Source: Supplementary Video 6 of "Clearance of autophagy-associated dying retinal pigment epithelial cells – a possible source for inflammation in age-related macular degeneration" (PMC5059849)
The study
The authors stress human RPE cells (ARPE-19 line or primary) with serum depletion and hydrogen peroxide to induce autophagy-associated cell death, then co-culture them with human phagocytes, with or without the glucocorticoid triamcinolone.

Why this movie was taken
Per the text, it accompanies the test of triamcinolone-treated human monocyte-derived macrophages (1 µM, 48 h beforehand) given ARPE-19 cells transiently transfected with GFP-LC3 and treated with H2O2 (1 mM, 2 h), not sorted. The caption gives no details, so the exact condition is inferred. Green is GFP-LC3, an autophagosome marker, present only in transfected cells; orange-red should be the CMTMR dye staining macrophages. Both overlie a grey PlasDIC transmitted-light image. Single panel. The dark or intensely orange clumps are not identified. The methods give images every 5 min for 24 h; the time covered by these 144 frames is not stated and no clock is printed. Scale bar appears to read 0.1 mm.

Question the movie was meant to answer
How do the macrophages and the H2O2-treated RPE cells, especially the green ones, behave towards each other over time?

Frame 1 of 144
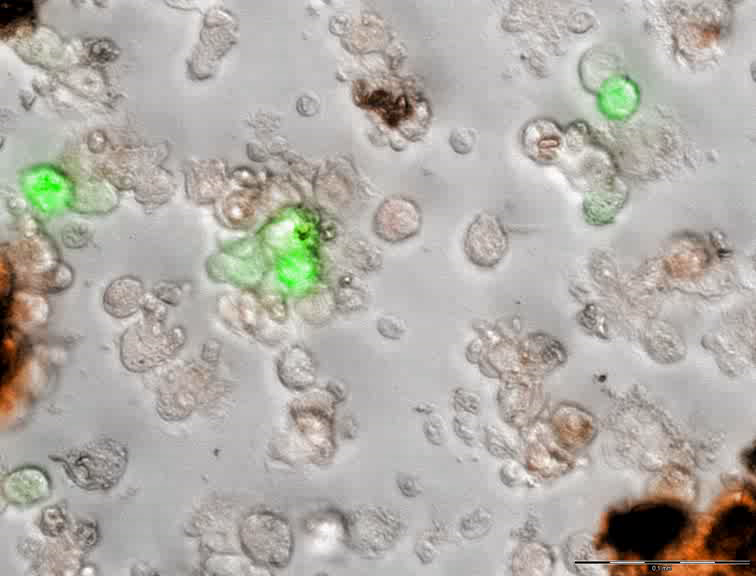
The retinal pigment epithelium normally lies as a flat sheet beneath the photoreceptors and engulfs their shed outer segments. When RPE cells themselves die, as in macular degeneration, phagocytes such as macrophages must clear them: they find the dying cell through soluble and surface "eat-me" cues, bind it, wrap it in actin-driven membrane and digest it in phagolysosomes. Here ARPE-19 cells injured by peroxide meet human macrophages that were probably pretreated with triamcinolone, a glucocorticoid known in other work to increase macrophage uptake of dying cells. The movie asks whether they seek out and engulf these targets.

At the start the RPE cells already look injured: many are rounded, detached from neighbours or heaped with granular, blebbed material, and none form a sheet. Only a few carry GFP-LC3. One is evenly bright and round, others are dim, and the brightest sit within or beside mixed clusters. LC3 diffuses through the cytosol until it is lipidated onto autophagosomes, so brightness alone mostly reflects expression and does not measure autophagy; puncta are not resolved convincingly here. CMTMR signal, presumably macrophage, is faint in several clustered cells and intense around dark clumps of uncertain nature. Some cells already touch, but one frame cannot separate contact from engulfment.

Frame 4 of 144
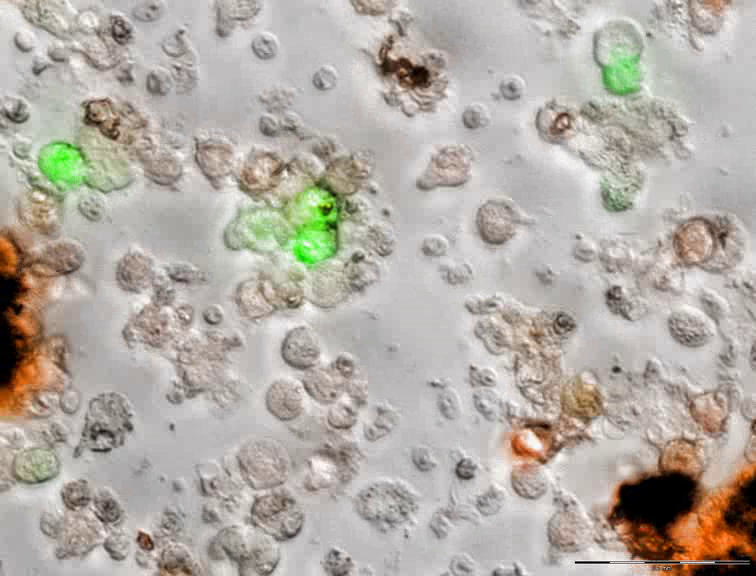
The CMTMR-labelled cells, presumably the macrophages, are the motile population here, while the GFP-LC3 cells mostly stay where they were relative to their neighbours once whole-field drift is discounted. Near the central GFP-positive cluster, one round labelled cell elongates, extends a protrusion and moves away from it, as expected of actin-driven crawling, so nearness to a bright target did not hold it. A dark, strongly labelled cell stretches and then compacts against the group beside the left GFP-bright cell. Another strongly labelled, refractile cell appears near the dark mass and ends against a mixed cluster; it may have settled from suspension rather than crawled.

In that cluster, a round cell progressively gains GFP-channel signal over its CMTMR signal. That could be uptake of LC3-containing material, but overlapping cells, focus or autofluorescence could also explain it. The upper GFP cell is pressed more closely into an unlabelled partner. Without a visible cup or internalized body, neither case establishes engulfment.

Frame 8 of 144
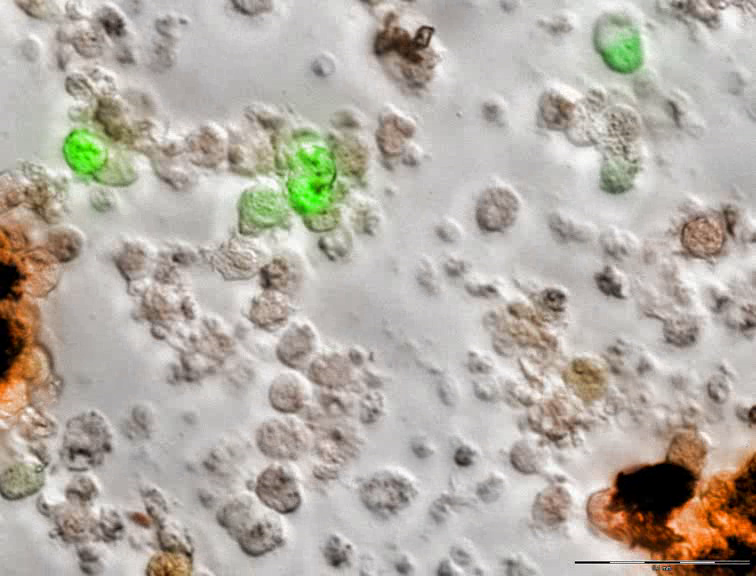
The labelled cells, presumably macrophages, keep sampling their surroundings rather than settling on the GFP-LC3 cells. A labelled cell just outside the central cluster, probably the one that crawled away earlier, first lingers, then reverses quickly and ends lobed near the cluster's edge. Such turning fits random search or a weak, shifting chemical cue. The refractile labelled cell did not stay with the mixed cluster as my last note implied: it appears to drop away, and a similar cell then extends toward the dark clump, rounds and flattens against it. That suggests adhesion to the clump, if it is the same cell.

The upper GFP-LC3 cell and its unlabelled partner go from two lobes to nearly one oval outline, the best engulfment candidate so far, though stacking, or retraction of a bleb belonging to the GFP cell, would look alike. The central bright pair also compacts. The doubly labelled round cell changes little, so its earlier signal gain has not led to visible internalization or digestion.

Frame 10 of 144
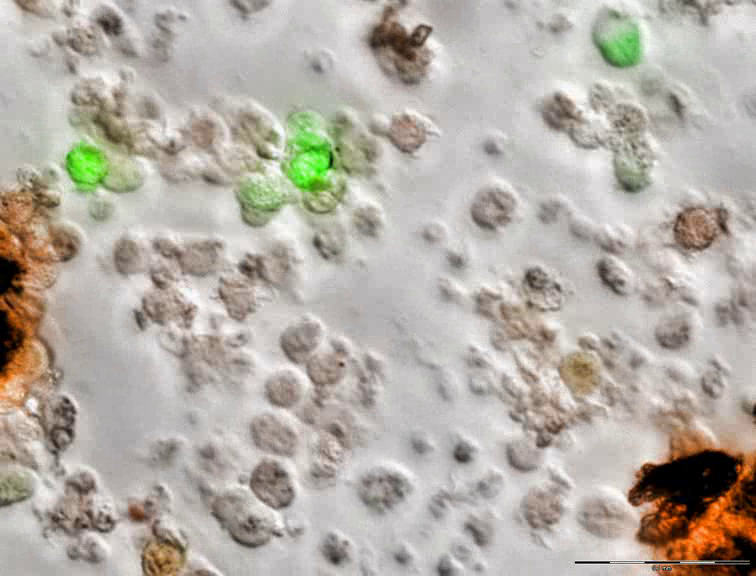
The loosely attached cells keep reshuffling around the GFP-LC3 targets, and none of the targets is visibly consumed. In the central cluster, the bright pair changes from two similarly bright lobes to one compact bright cell under a dimmer lobe. That fits one cell sliding over another or contracting, since digestion or leakage need not be invoked over two frames. The faintly labelled cell beside it, presumably a macrophage, edges away, rounds up and bears fine projections, so it is still probing. A weakly labelled cell below the cluster withdraws into a neighbouring group, and another near the left mass narrows as it approaches that mass.

The lower dark clump shifts quickly and then holds, perhaps tugged by adherent cells. It uncovers a large, pale cell, so the labelled cell I described flattening there may owe some signal to the clump's glow. The upper GFP-LC3 cell keeps a GFP-poor cap, which weakens the case for completed engulfment. The doubly labelled cell shows a rounded internal body, possibly its nucleus or a vacuole.

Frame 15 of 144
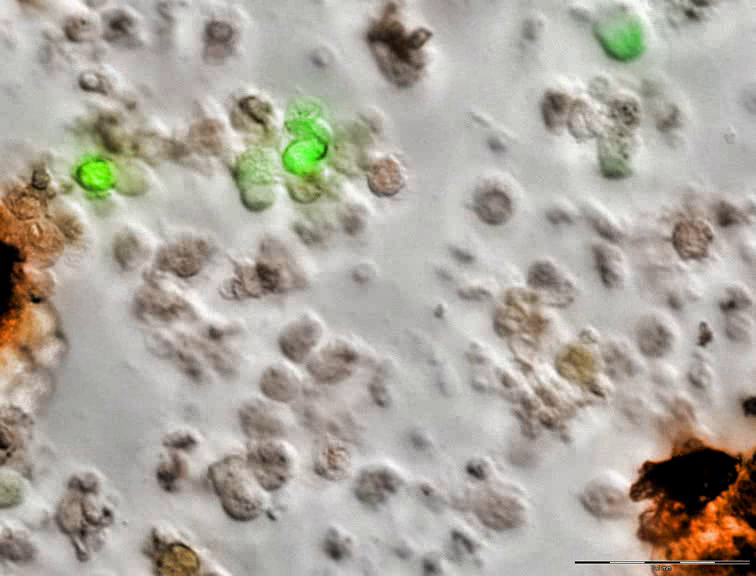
The motile cells keep making brief contacts, and the GFP-LC3 cells remain distinct bodies, but the left one no longer carries GFP alone. It has gained CMTMR-channel signal several-fold since the start, and the rise continues over this interval. The upper GFP cell has gained almost none, so GFP bleed-through is an unlikely cause, and no phagocyte encloses the left cell. Dye leaking from labelled cells and binding inside a dying one, a labelled cell lying over it, or autofluorescence of oxidised protein could each add this signal.

The faintly labelled cell beside the central cluster, presumably a macrophage, returns to its edge, flattens and elongates there, then rounds up with fine projections, which looks like probing rather than a phagocytic cup. A curved boundary again separates the two bright GFP cells, so their earlier compaction was reversible, not consumption. A weakly labelled cell in the group below draws out a tail, contracts and sends out thin looping membrane, probably by actin-driven ruffling. Weak CMTMR signal therefore may not rule out a macrophage.

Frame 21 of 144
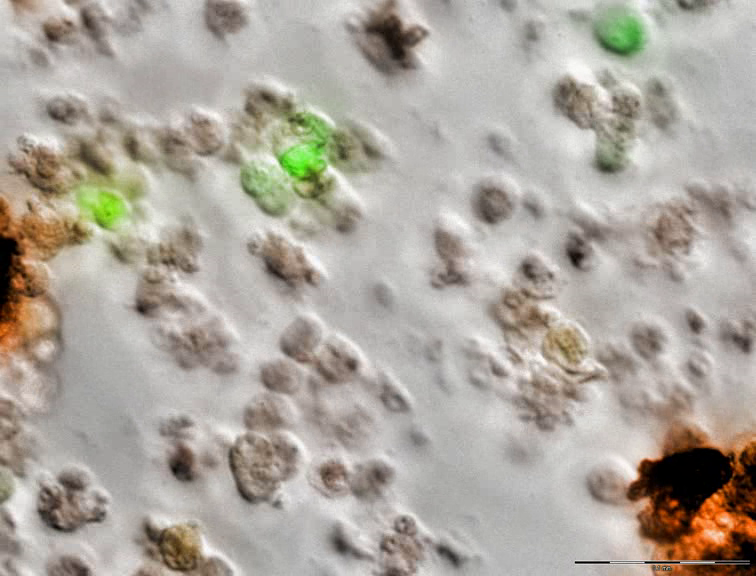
The phagocyte-like cells keep exchanging partners, and the main new contact forms around the left GFP-LC3 cell. That cell was compact and round; it quickly shifts away from its pale partner, elongates and gains a diffuse second lobe, then largely holds position. Meanwhile a round CMTMR-labelled cell, presumably a macrophage, comes up beside it and sends fine projections toward that lobe. The GFP cell may be tugged or starting to bleb. Its GFP dims by about a fifth, which could mean leakage, quenching or defocus, while its CMTMR-channel signal still climbs. The gain began before this contact, so the new partner is not its only possible source, and no cup encloses the cell.

The faintly labelled cell that kept probing the central cluster now leaves it, alternately stretching and rounding as it crawls past an unlabelled round cell toward the mixed cluster. Its repeated contact therefore did not become capture. The central bright pair keeps folding over itself, and its paler neighbour contracts with a granular texture that could be vacuoles or LC3 clusters. The upper GFP cell stays intact and nearly fills the outline where its GFP-poor cap was, with no sign of having been taken up.

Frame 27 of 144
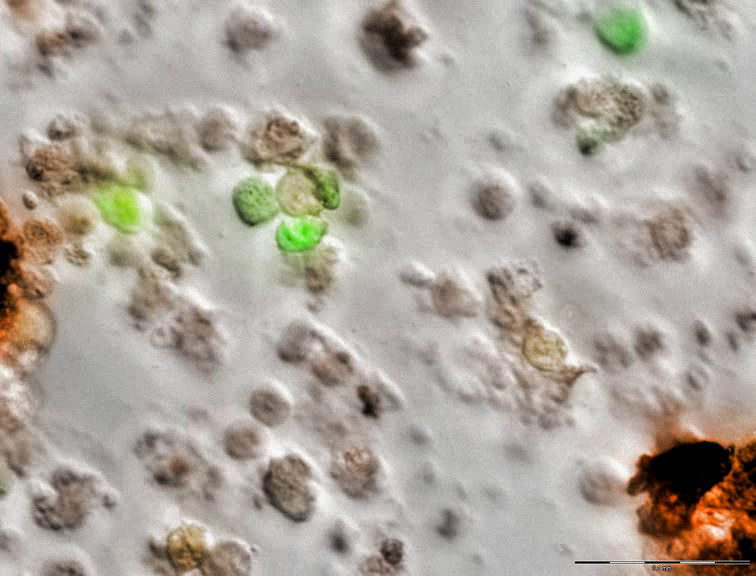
The central cluster loosens and reveals that its GFP-LC3 cells are still whole, while a new partner attaches to the brightest one. That cell slides steadily away from its dimmer mate, and a round, GFP-poor cell comes into view between them, so what I called a bright pair folding over itself also involved this third cell. The dimmer GFP cell now curves around it as a crescent, which could be compression, overlap or even uptake by the RPE cell, itself a phagocyte by trade. The paler neighbour draws its two lobes into one sharply bounded sphere with dark granules, possibly vacuoles.

A weakly CMTMR-labelled cell below crawls up, extends a lobe to the brightest cell, then stays against its underside: the most sustained approach so far, but without a cup. The wandering cell near the mixed cluster keeps stretching and rounding without joining it. In the group below the upper GFP cell, lobes merge over a weakly GFP-positive cell, whose visible area shrinks; covering or engulfment would both explain this.

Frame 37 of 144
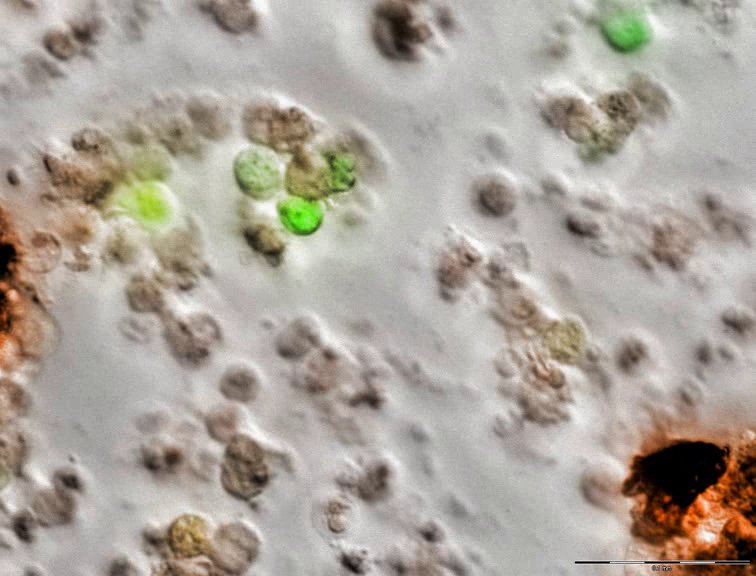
The weakly CMTMR-labelled cell beneath the brightest GFP-LC3 cell, possibly a macrophage, now works around its target: it spreads from the underside to the flank, then compacts into a dark, granular body still touching it. Such persistent contact suggests adhesion, but the GFP cell rounds up smoothly and stays bright, so no cup or digestion is evident. The crescent-shaped GFP cell gathers into a separate lumpy body beside its GFP-poor neighbour, which weakens my suggestion that it was taking that cell up. The paler GFP cell dims and stays granular, from protein loss or a focus change.

Below, a labelled granular cell slips off a grey neighbour, flattens, trails a thin strand to a dark rounded cell, then moves away, another touch-and-release encounter. The wandering cell finally reaches the mixed cluster and remains against it. Under the upper GFP cell, the merged lobes separate into distinct cells with weak GFP still between them, favouring covering over engulfment there.

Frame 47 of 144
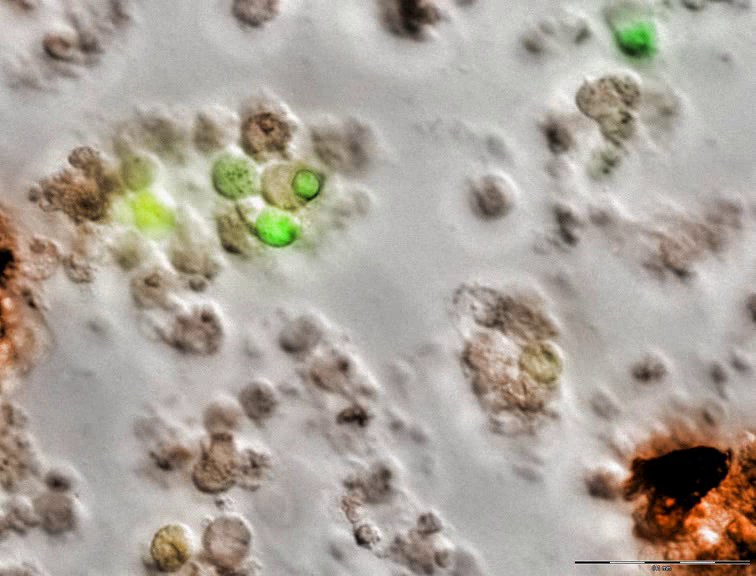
The GFP-poor cell in the central cluster briefly gives the strongest engulfment candidate so far. Its lumpy GFP-LC3 neighbour folds over its flank and darkens, then, only in the last frame, appears as a small, smooth sphere with a dark rim, apparently within the larger cell's outline. A phagosome drawing its membrane tight around the target would look like this, which revives the uptake idea I had weakened. A shrunken dying cell lying on top would too; one frame cannot establish a sealed phagosome, and the host's weak CMTMR signal leaves it unclear whether it is a macrophage or an RPE cell. GFP persists, so digestion is not evident.

The labelled cell under the brightest GFP cell stretches away, then contracts back against its flank, so adhesion outlasts its probing. The loose mixed cluster draws together into a compact mass with thin, ruffling membrane along its edge, pressing around the doubly labelled cell. Active adhesion and pulling probably gather it, but that cell's outline remains intact.

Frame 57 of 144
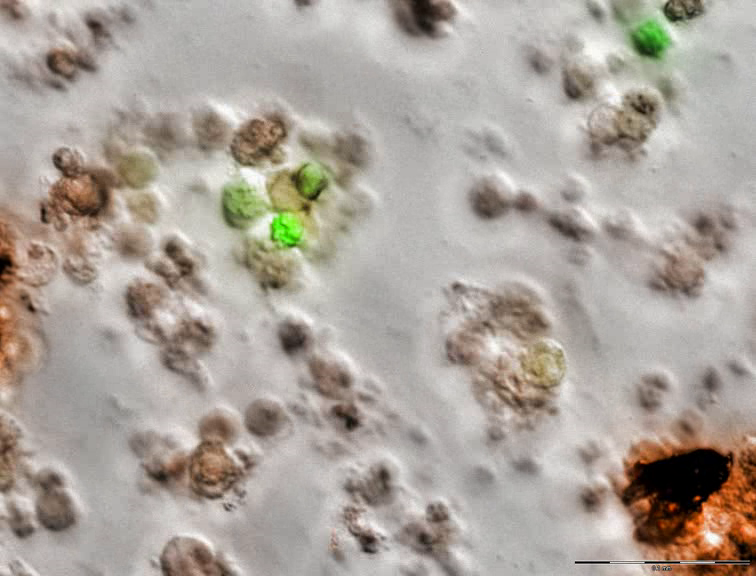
Two GFP-LC3 cells change abruptly, in opposite ways that suggest different stages of death. The left bright cell holds its signal at first, then loses nearly all of it within about two frames, leaving a pale round remnant in place. More than half of the CMTMR-channel signal it had gained goes with the GFP, so both labels probably shared one compartment; without any visible capture, membrane rupture and escape of soluble protein fit better than acid quenching of GFP alone. The strongly CMTMR-labelled cell beside it, presumably a macrophage, rounds into a compact body but does not visibly surround the remnant. As that cell empties, the brightest central cell shrinks within a single frame from a smooth oval to a small, crumpled, still intense body, as in condensation with its contents retained. Its weakly labelled companion shifts from flank to underside and keeps contact, again without a cup.

The small GFP sphere I called the strongest engulfment candidate reopens by the next frame into a lumpy, elongating body that projects beyond its supposed host, so overlap or attachment now looks more likely than a sealed phagosome. The doubly labelled cell stays intact at its cluster's edge.

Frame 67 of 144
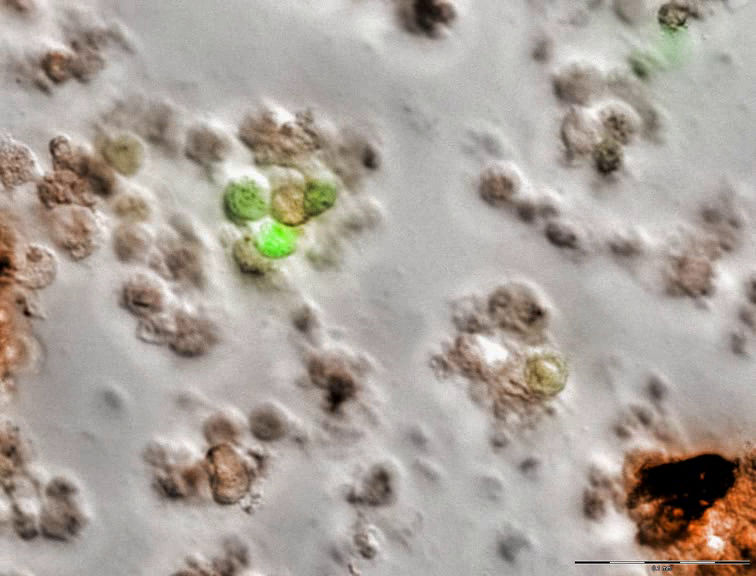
A second GFP-LC3 cell, the upper one, now loses its contents abruptly. It stays compact and bright at first, then within about two frames its sharp outline gives way to a dim, spreading haze that keeps fading. Membrane rupture releasing soluble GFP-LC3 is the likeliest reading, as for the left cell, though loss of focus could contribute; its dark granular neighbour shows no matching gain in signal, so uptake is not supported. The left cell's pale remnant also remains uncleared, while the labelled mass beside it loosens into separate cells.

The brightest central cell swells from crumpled back to smooth and round, so the condensation I described was reversible, perhaps blebbing or a volume change before lysis. Its weakly labelled companion, possibly a macrophage, spreads along its lower flank, then bunches up without enclosing it. A nearby cell frees itself from its group, ruffles toward this cluster, then falls back. The doubly labelled cell persists as its cluster loosens.

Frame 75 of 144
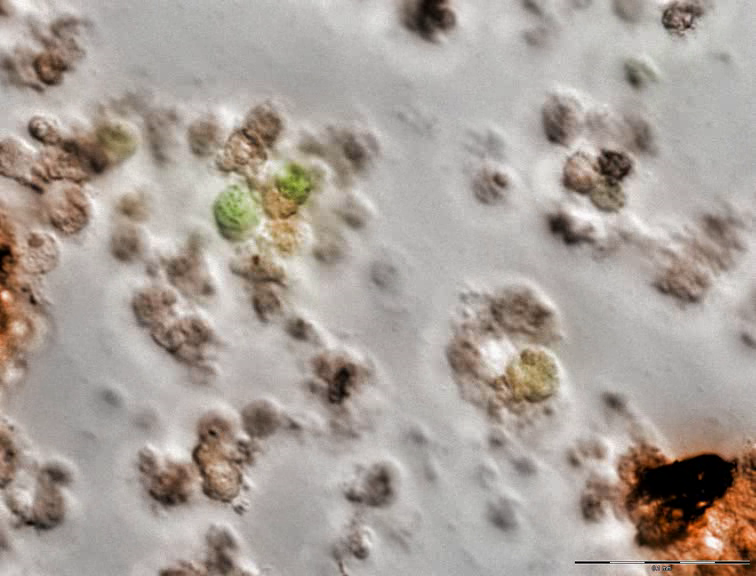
A third GFP-LC3 cell now empties abruptly. The brightest central cell swells unevenly first: a smooth, paler lobe bulges from its lower side, the whole cell becomes lumpy, and then within about two frames only a faint, ragged haze is left, nearly gone by the end. Its recovery from crumpling therefore only delayed death. Ballooning before sudden loss fits a failing membrane, as suggested for the left and upper cells, better than digestion, which would probably fade the signal more gradually inside a host.

The long-attached companion, possibly a macrophage, stretches downward into a tail, rounds up beneath the target before the loss, then spreads as it happens, but it gains no lasting GFP. Contact precedes rupture but cannot be shown to cause it. CMTMR-positive granular material continuous with the GFP-poor neighbour then fills the vacated space, perhaps that cell spreading over remains.

The two other central GFP cells survive. One stays vacuole-like and granular; the other rounds up against the GFP-poor cell and, like the left cell before it, takes on CMTMR-channel signal without losing its own sharp outline. The doubly labelled cell becomes lumpy and more granular but remains whole, while the upper cell's haze disperses.

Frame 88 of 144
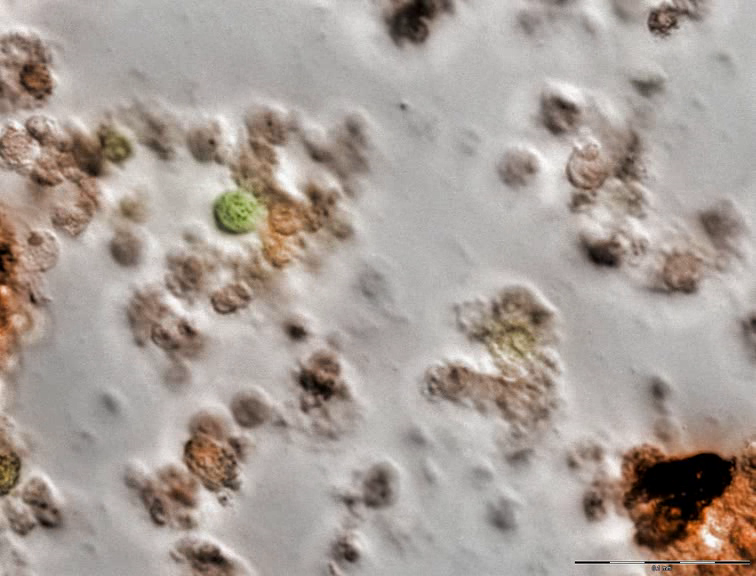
A fourth GFP-LC3 cell is lost: the one pressed on the GFP-poor, now clearly CMTMR-positive cell. It first shifts along that neighbour's flank as a round body carrying both GFP and CMTMR-channel signal. A smooth, pale lobe with GFP but little CMTMR signal then balloons from its free side, and within about two frames nearly all the GFP vanishes. The lobe forms away from the neighbour and holds soluble GFP, so blistering followed by rupture fits better than digestion. The neighbour gains no lasting GFP, although fragments could be dispersed or taken up unseen. The granular GFP cell stays bright and becomes rounder.

The doubly labelled cell behaves differently. Its sharp outline softens early, then its signal spreads into the cells above it as dim, patchy material that persists while the cluster elongates and splits into two masses. Ruptured contents trapped among cells would look like this; so would piecemeal uptake by macrophages, which makes it a candidate for clearance.

The long-attached companion stretches downward, contracts and leaves the central cluster. It shows no obvious GFP load, so its contact with the target that emptied earlier did not become a visible meal.

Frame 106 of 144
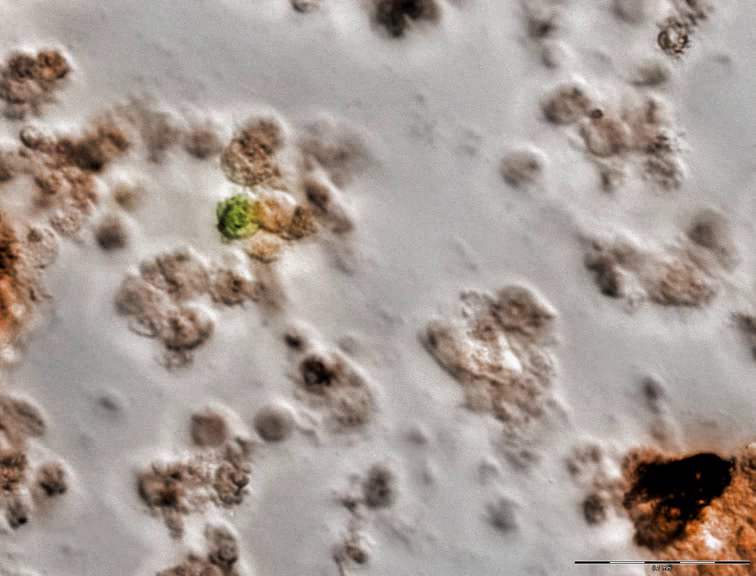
Abrupt signal loss now reaches beyond the GFP-LC3 cells. In the lower group, a granular, strongly CMTMR-labelled cell, presumably a macrophage, keeps its signal for most of the interval, then loses it within about three frames and leaves pale granular debris in fair focus. CMTMR normally stays bound to intracellular protein, so lysis fits best. Phagocyte death would limit clearance. A dim GFP cell beside the left mass loses its signal over the same few frames, far from the first, so the timing is probably coincidental.

The patchy GFP material in the mixed cluster disappears early, in a single frame step, while the surrounding cells compact around a refractile gap. They retain no visible GFP, which weakens my piecemeal-uptake suggestion and favours sudden dispersal or covering of ruptured contents.

The granular central GFP cell persists, but late on it darkens, coarsens and presses a flattened face against its CMTMR-positive neighbour. Their brief overlap resolves into distinct bodies, so this is close contact, perhaps with condensation, rather than demonstrated engulfment.

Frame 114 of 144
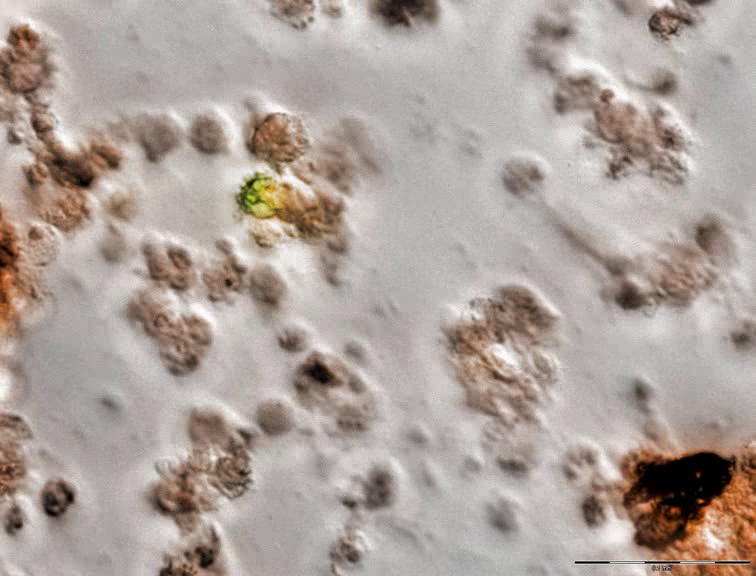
The last clearly bright GFP-LC3 cell in view is now worked into closer contact with its CMTMR-positive neighbour, presumably a macrophage, but is not visibly swallowed. Their boundary blurs, separates, then blurs again as the pair shifts toward the granular cell above. The GFP cell ends with a ragged, knobbly edge and a zone of mixed signal where they meet. Nibbling of fragments or partial wrapping could produce this, but so could one blebbing cell overlapping the other. Bright GFP argues against lysis so far, unlike the earlier abrupt losses.

Other cells remain motile. The group below loosens into separate granular cells, and a smooth round cell comes into view at its edge. Across the field, a dark cell withdraws into its cluster while a thin process roughly 50 µm long becomes distinct, reaching toward an isolated round cell. It is probably a stretched tail or retraction fibre, and shows no transfer of material. The mixed cluster draws in its protruding flank around the persistent gap, so adhesion and contractility evidently outlast its lost GFP cell.

